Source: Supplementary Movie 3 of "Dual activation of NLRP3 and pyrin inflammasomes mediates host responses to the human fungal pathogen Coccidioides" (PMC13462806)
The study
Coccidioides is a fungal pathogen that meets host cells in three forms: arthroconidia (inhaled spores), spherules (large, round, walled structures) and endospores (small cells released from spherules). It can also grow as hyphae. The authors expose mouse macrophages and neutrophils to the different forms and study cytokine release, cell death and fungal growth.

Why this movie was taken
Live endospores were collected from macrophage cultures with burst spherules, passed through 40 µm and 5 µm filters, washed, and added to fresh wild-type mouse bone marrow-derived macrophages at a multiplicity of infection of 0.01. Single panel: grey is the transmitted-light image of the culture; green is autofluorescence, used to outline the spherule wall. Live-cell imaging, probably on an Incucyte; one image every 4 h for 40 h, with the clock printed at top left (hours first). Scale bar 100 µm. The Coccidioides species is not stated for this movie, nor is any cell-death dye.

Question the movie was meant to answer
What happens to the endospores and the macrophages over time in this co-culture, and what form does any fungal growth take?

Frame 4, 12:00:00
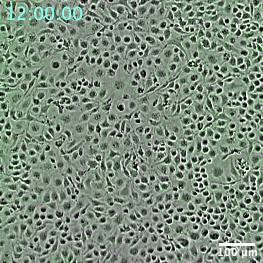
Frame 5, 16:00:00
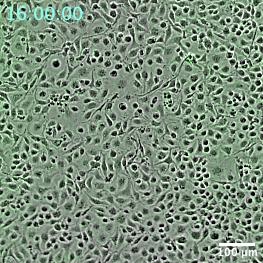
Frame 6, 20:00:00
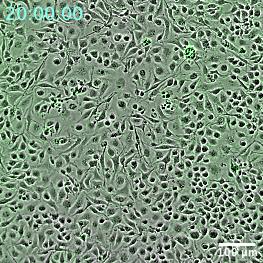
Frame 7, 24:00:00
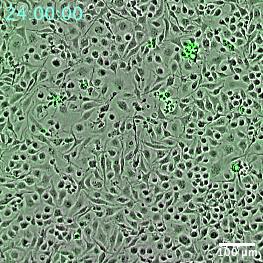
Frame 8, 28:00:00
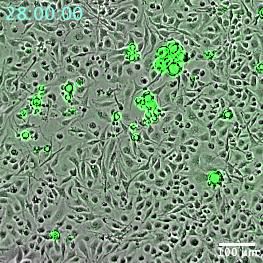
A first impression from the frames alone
Several future spherules mature together as one packet about the size of a macrophage. Seen: from 12-16 h, and most clearly at 20-24 h, roughly five to ten small dark bodies sit inside one compact, bright-edged outline about 30 µm across. By 28 h the same sites hold packed spherules. Established: endospores are small enough to be engulfed, and they can stay attached to one another after release. Inference: each packet may be a set of endospores held in one macrophage or in a few fused macrophages, which the growing spherules then outgrow. A clump that re-formed after the 5 µm filter would look similar. If the packets are intracellular, macrophages would concentrate and shelter the fungus, which could help explain about 50 fungal bodies at a nominal MOI of 0.01.

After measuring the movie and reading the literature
Fungal spherules grow up in tight clusters
In this one movie, two of seven multi-spherule clusters (the central and upper-right ones) were followed back by eye to tight knots of small bodies at 16-20 h, but whether each knot lay inside one macrophage is untested, and one similar knot gave only a single spherule.

The claim that needs proof, that each packet sits in one macrophage, could not be tested here: the files contain no membrane marker, wall-access stain, uptake block or endospore-alone control, and frames are 4 h apart. The wider claim that spherule clusters start as packets is also only partly supported.

What is seen: endospores added to macrophages became spherules that stand in clumps. I hand-read 39 at 36 h: seven groups of two to eight, and eight singles; the median neighbour distance was 30 µm against 48 µm if random. Two of the seven groups could be followed back by eye, after correcting a 60 µm field jump. Near the centre, adjacent knots of about four and six to seven bodies appear at 12-16 h and enlarge in place from about 5 to 8 µm before green walls fill the spot. At upper right a knot is clear only at 20 h.

What went against it: counting small bodies around all seven later groups, only two (central and L2) reached seven at 20 h, a level met in 0.3% of fungus-free windows; upper-right reached six, which such windows also reach. The groups as a set exceeded background at 16-24 h but also at 0 h, and single spherules exceeded it at 20-24 h too, so crowding contributes. One convincing packet gave a single spherule with dark bodies left beside it. Whole-field searches found no excess. Dying or crowded macrophages can look the same, and a bright phase halo is not a host membrane.

Cause, untested: endospores stuck together fit best, because they are known to clump in host-free culture and repeated chance uptake is improbable at MOI 0.01. Gathering by a macrophage remains open. Endospores reportedly form hyphae without macrophages, and phagocytosis is required for macrophage-induced spherulation from arthroconidia (PMC13251436), which says endospores remain to be explored.

The intracellular idea is partly in the source paper: Supplementary Fig. 4 draws endospores in a macrophage vacuole becoming a spherule, without data. Figs 4-6 and the passages read do not describe packets. Movie 2, with arthroconidia, shows singles and a few pairs; no other opened movie uses endospores. What is left as new is a modest description of clumped growth in one field. A membrane reporter with an outside-only wall stain, imaged every 15-30 min, would decide it.

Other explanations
1) Dying or blebbing macrophage, or crowded host cells, mistaken for a packet: probable at R2 (dark bodies stay beside a single spherule) and possible at L/L2; about 15% for the central and upper-right packets, which become green and ringed in place. The 0 h excess supports some contribution of crowding.
2) Carry-over spherule releasing a second brood: about 3%; no large body or green wall seen at 0-12 h, and the inoculum passed a 5 µm filter.
3) Separate spherules migrating together late: about 2% at the central site, already grouped at 16 h; not excluded for the other 5 groups.
4) Halo or sharpening artefact: explains the bright outline, not the bodies, which persist in three to four frames.
5) Frame shift: real, corrected.

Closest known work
Nearest: PMC13251436 (opened in part). Same: BMDM contact and phagocytosis drive spherule formation; spherules tend to be intracellular at day 1, extracellular at day 2. Different: arthroconidia; no packets found in the passages read; it says macrophage-endospore interaction remains to be explored. PMC11776725 (opened): its abstract; spherules can develop within macrophages. PMC11774042 (opened in part): released endospores clump without host cells and a dispersant is used; clumps of spherules carry a film. PMC4466529 (opened in part): human neutrophils engulf individual endospores; killed fungus, no outgrowth. PMC6091969 (abstract only): macrophages cluster round Aspergillus spores. LEFT AS NEW: only the time course and group sizes of clumped spherule growth from endospores in one field.

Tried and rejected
Whole-field small-body knot detector: no excess over random, but it also thinned obvious packets, so weak evidence. Fine-texture energy: did not predict later fungus at 20 h; the packet look is not specific. Automatic circle detection failed with hundreds of false circles; centres were hand-read. Chosen-centre test replaced as the main test by all-groups test, which weakened the claim: upper-right no longer stands out by count and a 0 h excess appears. Raw phase correlation replaced by band-passed correlation. The link to 50 bodies at MOI 0.01 was not tested: one chosen field, and 39 spherules counted in the registered window.

